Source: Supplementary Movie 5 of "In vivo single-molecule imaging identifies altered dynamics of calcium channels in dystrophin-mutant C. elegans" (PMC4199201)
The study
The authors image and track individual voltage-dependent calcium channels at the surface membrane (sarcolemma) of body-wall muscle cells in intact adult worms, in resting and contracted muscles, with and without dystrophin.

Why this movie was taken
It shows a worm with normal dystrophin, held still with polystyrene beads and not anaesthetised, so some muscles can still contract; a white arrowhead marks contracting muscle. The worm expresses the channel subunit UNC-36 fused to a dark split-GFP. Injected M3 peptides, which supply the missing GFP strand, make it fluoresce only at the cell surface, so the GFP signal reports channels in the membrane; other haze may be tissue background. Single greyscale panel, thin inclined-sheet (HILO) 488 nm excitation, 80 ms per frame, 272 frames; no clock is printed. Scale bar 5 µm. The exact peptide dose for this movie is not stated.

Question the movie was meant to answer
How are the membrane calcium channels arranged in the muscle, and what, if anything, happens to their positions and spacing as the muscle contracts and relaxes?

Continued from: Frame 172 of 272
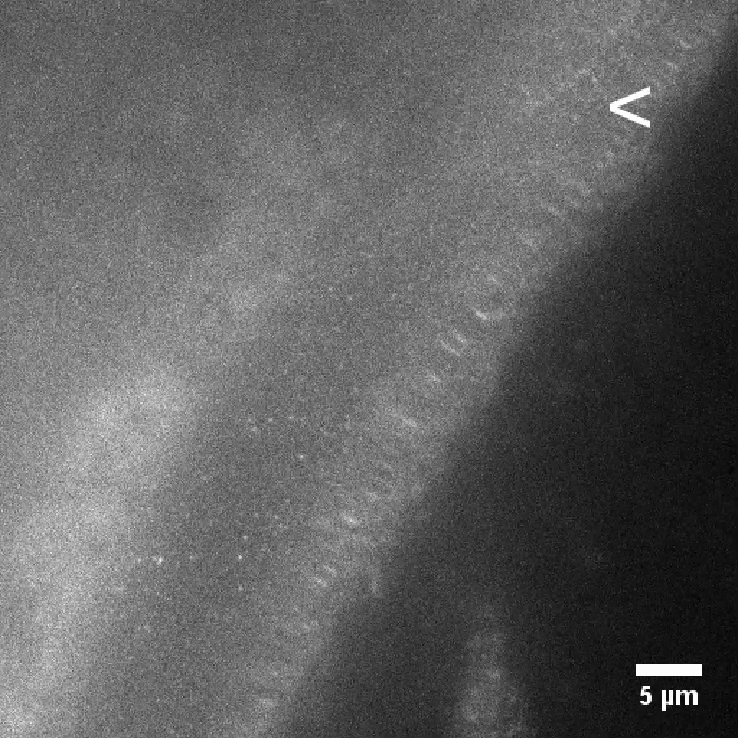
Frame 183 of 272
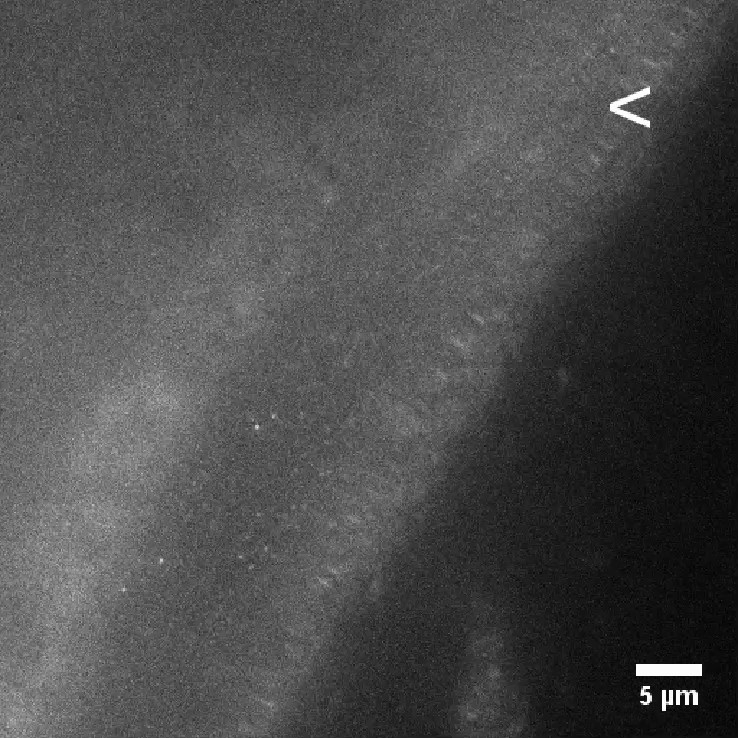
The muscle near the arrowhead contracts strongly. Within about 0.7 s, body wall on the mid-band side slides about 2 µm toward the arrowhead, nearly all before the last 0.2 s, while wall beyond it moves little overall, so the segment shortens by more than 1 µm. This continues the turn-back that had just begun.

The channels outside it are carried in a graded way. Puncta close to the arrowhead move about 1.5 µm, those at the edge of mid-band somewhat under 1 µm, and those far away hardly at all. Far from the arrowhead, two likely matched UNC-36 puncta remain about 6 µm apart, each shifting no more than about 0.3 µm, while nearby puncta come and go, which fits blinking at anchored sites.

Bars just inside the arrowhead turn from coarse to fine and the flank becomes smoother. Bunching of cuticle ridges as the wall shortens could do this, though depth may contribute. The speck beside the flank moves less than 1 µm despite the large slide, so it does not report body movement.

Discrete puncta briefly appear between mid-band and the arrowhead, then fade as the whole field dims. They show no obvious clumping.

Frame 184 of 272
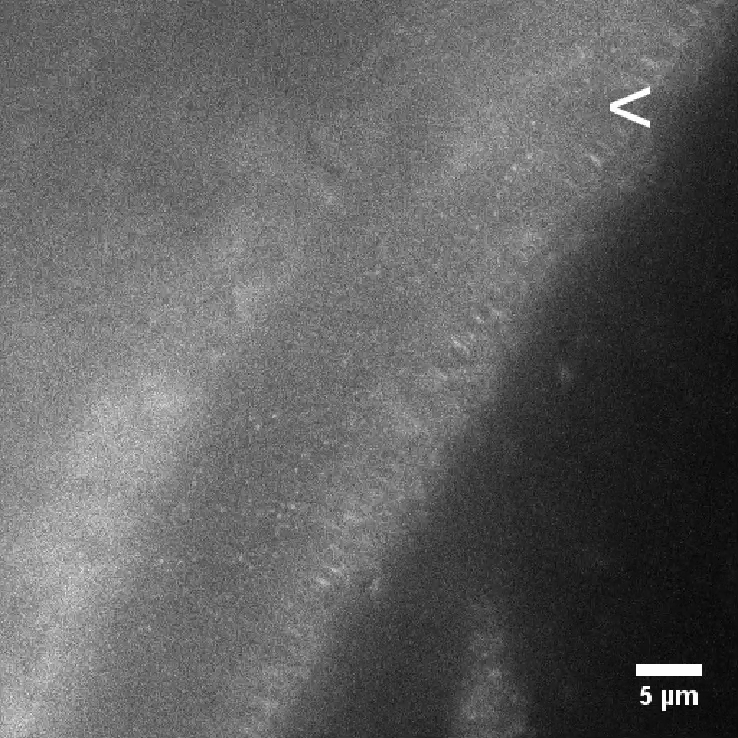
The muscle near the arrowhead holds its shortened state for this 80 ms, and the membrane channels stay at their sites. The flank keeps its outline, and bars on both sides of the arrowhead move by no more than about 0.1 µm, so the strong contraction has reached a plateau and has not yet been released.

Mid-band, the brightest UNC-36 pair dims sharply, but faint signal remains at both positions, about 1.5 µm apart. A bright punctum farther from the arrowhead also nearly vanishes while the tissue around it brightens. GFP blinking, or slight local defocus, explains this better than channels leaving the membrane.

Nearer the arrowhead, a short row of puncta roughly 1 µm apart becomes visible, running roughly along the body. Haze rises inside and outside the worm, so these are probably existing channels revealed by better light or focus. They lie in membrane just outside the shortened segment, which is being pulled, so their discrete, unclumped spacing probably represents a stretched rather than a resting state.

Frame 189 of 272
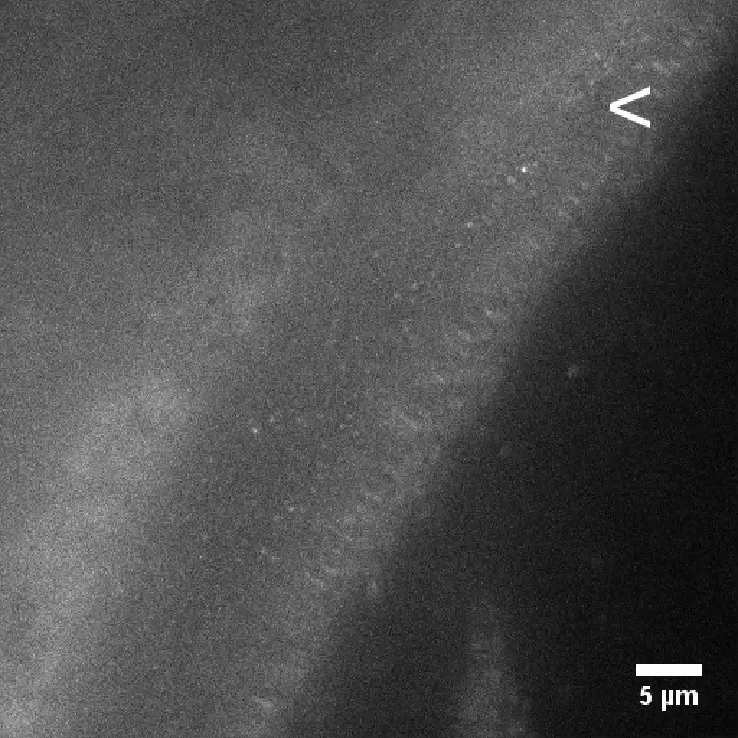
The muscle near the arrowhead begins to let go, and the membrane it had stretched slides back with its channels in place. A short row of UNC-36 puncta just inside the arrowhead first moves little, then over the last 0.24 s slides roughly 1 µm toward mid-band, while wall beyond the arrowhead moves about 0.3 µm the other way. The two ends are parting, so this is release, not a new pull.

Spacing tightens as tension falls. Two neighbours in the row go from about 1.4 to 1.2 µm apart, and members about 6.2 µm apart along the body close to about 5.7 µm, a change of some 8%. They ride together without scattering or clumping, as expected for channels anchored in an elastic sheet, although tilt of the membrane could add to the apparent shortening.

Farther along, movement dies away: mid-band puncta shift by no more than about 0.4 µm in the same direction.

Discrete puncta also appear between these regions, probably as membrane enters the light sheet. Haze dims everywhere late on, so simultaneous losses are optical.

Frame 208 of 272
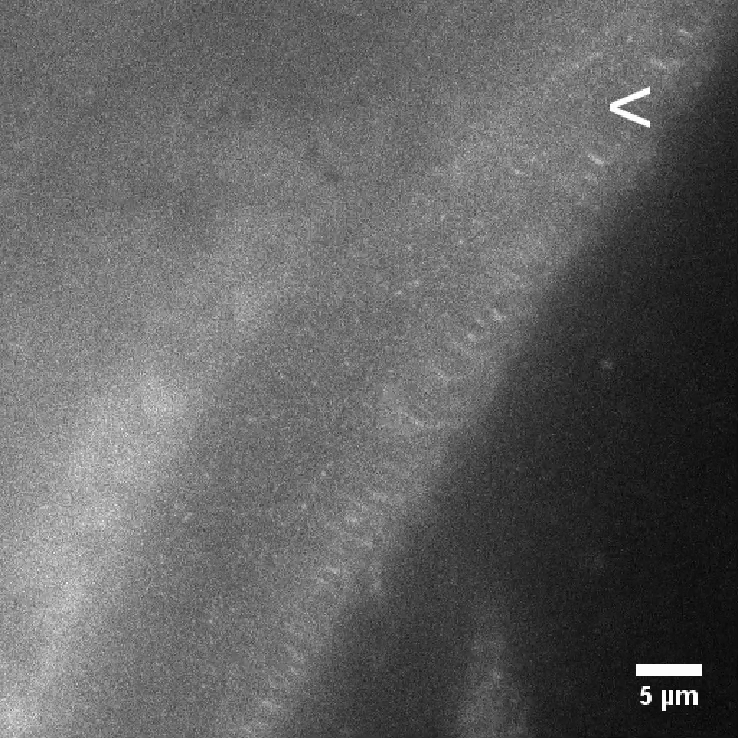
The muscle near the arrowhead finishes relaxing and contracts again. For about 0.6 s its ends keep parting; then, over about 0.9 s, the mid-band side reverses and moves roughly 1.4 µm toward the arrowhead, so the segment shortens once more.

The UNC-36 row between mid-band and the arrowhead goes with it, slipping back about half a micrometre and then forward by more than 1 µm. One member is recognisable through most of the interval, giving a view of a channel site during both release and pull; it keeps its place in the row, and a partner about 4.6 µm away stays within about 0.1 µm of that distance.

One bright mid-band punctum stays within about 0.3 µm for some 1.3 s, with a slight shift toward the arrowhead as the pull begins. It vanishes by the end while the field brightens, which fits bleaching, blinking or local defocus better than the channel diffusing away.

Transverse streaks about 1 µm long end up near the arrowhead; these may be moving channels, blurred rows or surface folds. Bars sharpen along the whole flank as haze rises, so light or focus contributes.

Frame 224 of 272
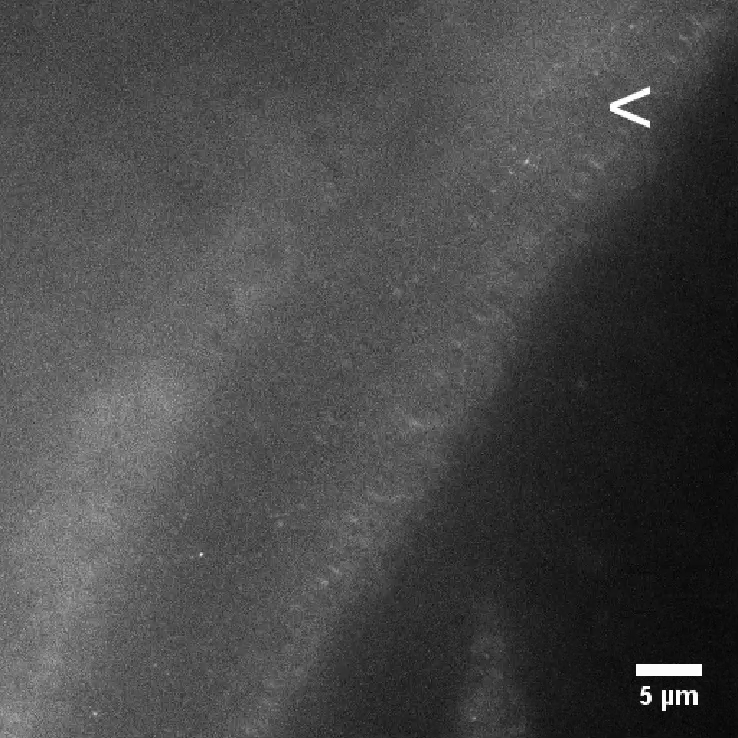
The muscle near the arrowhead reaches its shortest within the first quarter- to half-second and then relaxes. Body wall beyond the arrowhead moves away by over 1 µm in the last 0.7 s, while the mid-band side falls back by about half a micrometre or more, so the segment lengthens by about 1.3 µm.

The UNC-36 row inside the arrowhead recoils with its wall, by nearly 1 µm, and its members stay discrete. Two sites about 9.7 µm apart along the body at the height of the pull are about 9.2 µm apart once it eases, a reversal of the stretch by some 5%. In the last 0.6 s the brightest puncta keep steady spacing, with neighbours about 1–1.5 µm away and no clumping.

Mid-band, a likely matched pair remains about 1.5 µm apart, and the bars there hold within about 0.5 µm, supporting stable anchoring where little strain arrives. The speck outside the flank drifts toward mid-band while wall beyond the arrowhead goes the other way, so it says nothing about contraction. Final losses accompany field-wide dimming, so they are not evidence of channel removal.

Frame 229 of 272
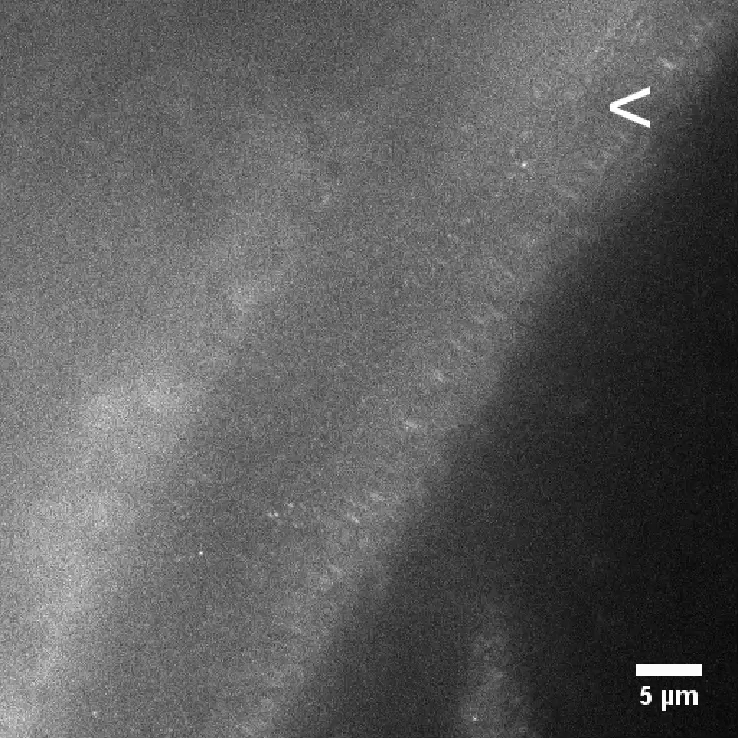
The muscle near the arrowhead is relaxed and almost still, with its membrane channels at rest. Over 0.4 s, body wall on either side of the arrowhead shifts by only 0.2–0.5 µm, much less than in the strokes, as the relaxation ends. The bright UNC-36 punctum inside the arrowhead drifts about 0.3 µm toward mid-band with its wall and keeps about 1.3 µm from its neighbour, so spacing is steady in this easier state. Having stayed recognisable for close to a second, it is probably an anchored channel site.

In quiet mid-band, one UNC-36 site lights, fades and lights again in nearly the same place, and a solitary punctum farther from the arrowhead does not move. This supports blinking or slight defocus at fixed sites.

The ladder near the arrowhead looks finer, but haze brightens everywhere by the end, revealing detail, so it is not a sign of contraction or easing. No clumping is visible.

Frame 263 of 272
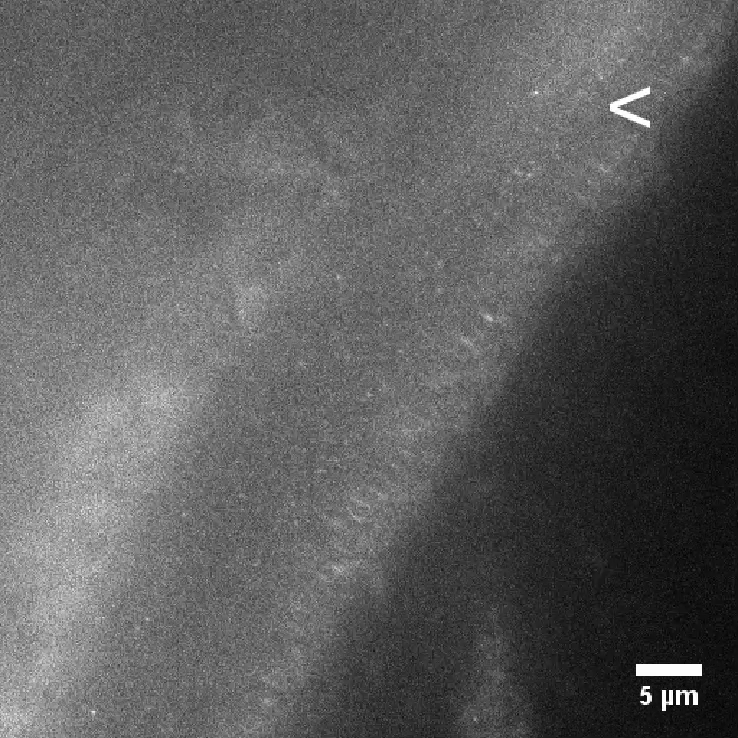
The muscle near the arrowhead goes through another full stroke. From about 0.2 s to 1.4 s into the interval its ends converge by about 2 µm, mostly because wall beyond the arrowhead is drawn in, while the mid-band side comes about half a micrometre to meet it. It then relaxes by nearly as much over the last 1.3 s. The adjacent flank ends almost where it began, so comparing first and last frames alone would hide the stroke.

The channels move with the wall. Puncta between mid-band and the arrowhead go up to about 1 µm toward it as the segment shortens, and much of this returns within the following 0.6 s. At the end, puncta about 1 µm apart occupy nearly the original spot, separate and unclumped, though their identities across the gap are uncertain.

Mid-band, the pull shifts the membrane by about half a micrometre. One site fades, then lights again within about 0.4 µm some 2.2 s later, and a solitary punctum farther from the arrowhead recurs within about 0.2 µm. Such returns favour blinking or defocus at anchored sites, probably set by the dense-body lattice.

Too few puncta remain to follow spacing through this stroke.

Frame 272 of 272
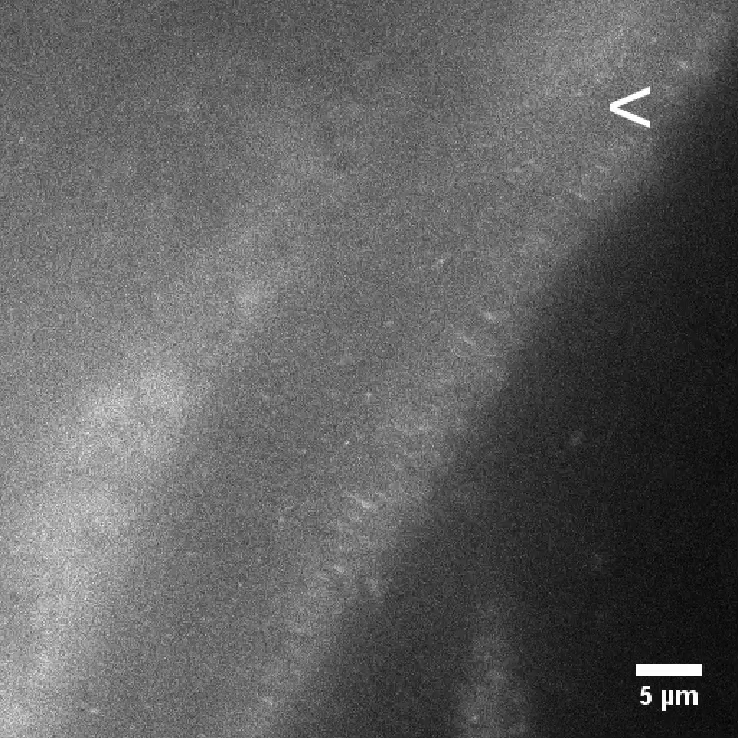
The muscle ends the movie relaxed and nearly quiet, perhaps with the first half-micrometre of another pull as wall beyond the arrowhead draws slightly in. Over the last 0.7 s, a solitary mid-band UNC-36 punctum is present at both ends within about 0.2 µm. A pair of faint puncta farther toward the arrowhead brightens into one short spot at about the same place, while single puncta elsewhere vanish or light up, again fitting blinking or defocus at stable sites. Deeper tissue haze and the main bars hold position too.

Across the movie the arrowhead segment shortens and lengthens about every 3 s, and channels in the membrane beside it ride along in a graded way. Their spacing widens by a few per cent when that segment pulls and closes when it eases, and they return to the same sites without visible clumping or scattering. This suggests stable anchoring, probably at the dense-body lattice, in a membrane that strains with the muscle. Only one tentative pair was seen inside the contracting segment itself, and without a mutant the frames cannot reveal dystrophin's role.

Far fewer puncta remain than at the start although haze persists, which gradual bleaching explains best.

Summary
Depolarised body-wall muscle opens EGL-19 channels, known to associate with UNC-36, and calcium entry drives contraction. Dense bodies transmit this pull across the sarcolemma to the cuticle. Surface UNC-36 starts as many separate puncta, often about 1 µm apart (0 s). The muscle segment beside the arrowhead then shortens and lengthens repeatedly, about every 3 s: its two ends converge by 1–3 µm, reaching their closest near 0.6, 3.6, 7.5, 11, 14, 17 and 20 s, and part in between. Each pull drags the neighbouring membrane and its channels toward the arrowhead, by up to 2–3 µm nearby, about 0.5 µm mid-band and little farther away; the sharpest takes 0.4 s (by 3.3 s). Each release lets much of that membrane recoil, on top of a slow net shift toward the arrowhead. A speck beside the flank moves independently and is probably loose debris. About one-sixth of the mid-band puncta remain at 21.7 s although tissue haze persists, best explained by gradual bleaching, whereas rapid losses and returns fit light, focus or blinking.

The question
Largely, for membrane next to the contracting segment. At rest the channels form discrete puncta in a band along the body, with short irregular rows (frame 1). During strokes they move with the body wall as one graded sheet rather than sliding within it. Identified puncta followed through a cycle change spacing slightly and reversibly: one pair is about 17.9, 17.4, 18.1 and 17.8 µm apart along the body as the arrowhead segment pulls, eases, pulls and eases (frames 9, 25, 48, 60). Later, members of a row close from about 6.2 to 5.7 µm on release (frames 184–189). These channels lie beside the contracting segment, so they spread when it pulls. Inside it, one tentative pair draws from about 3.4 to 3.0 µm as shortening begins (frames 114–129), suggesting that spacing narrows there. Nothing clumps. Membrane tilt could imitate part of these few-per-cent changes, and without a mutant the movie cannot show dystrophin's role.

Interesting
1. Channels recur at sites in two row orientations. Some mid-band rows cross the body axis steeply, at nearly 60° (frames 86–102), while others run along it (frame 189). Dense bodies, known to stand 1.0–1.5 µm apart, may set both; in obliquely striated muscle their rows lie at only about 6° to the filaments when relaxed but up to 30° when contracted [PMC12703992], still less than the steep rows, so a second lattice direction or another scaffold is possible. Confidence: low to moderate. Test by imaging UNC-36 with a dense-body marker such as vinculin (DEB-1).

2. Neighbouring stretches of body take turns: when the arrowhead segment shortens, the membrane toward mid-band lengthens, and the reverse on release. Fixed body length between beads, or independent contraction of single muscle cells pulling on passive neighbours, could explain it. Confidence: high for the opposed motion, low for cause. Test with a muscle calcium reporter and marked cell borders.

3. The transverse bars by the flank, about 1.2 µm apart, move with the channels yet probably belong to another layer. In a companion worm from the same study, similar stripes appear at a shallower focus than the channel rows, which favours cuticle or hypodermis tied to muscle through its attachments. Confidence: moderate. Test with a cuticle collagen marker and fast volumes.

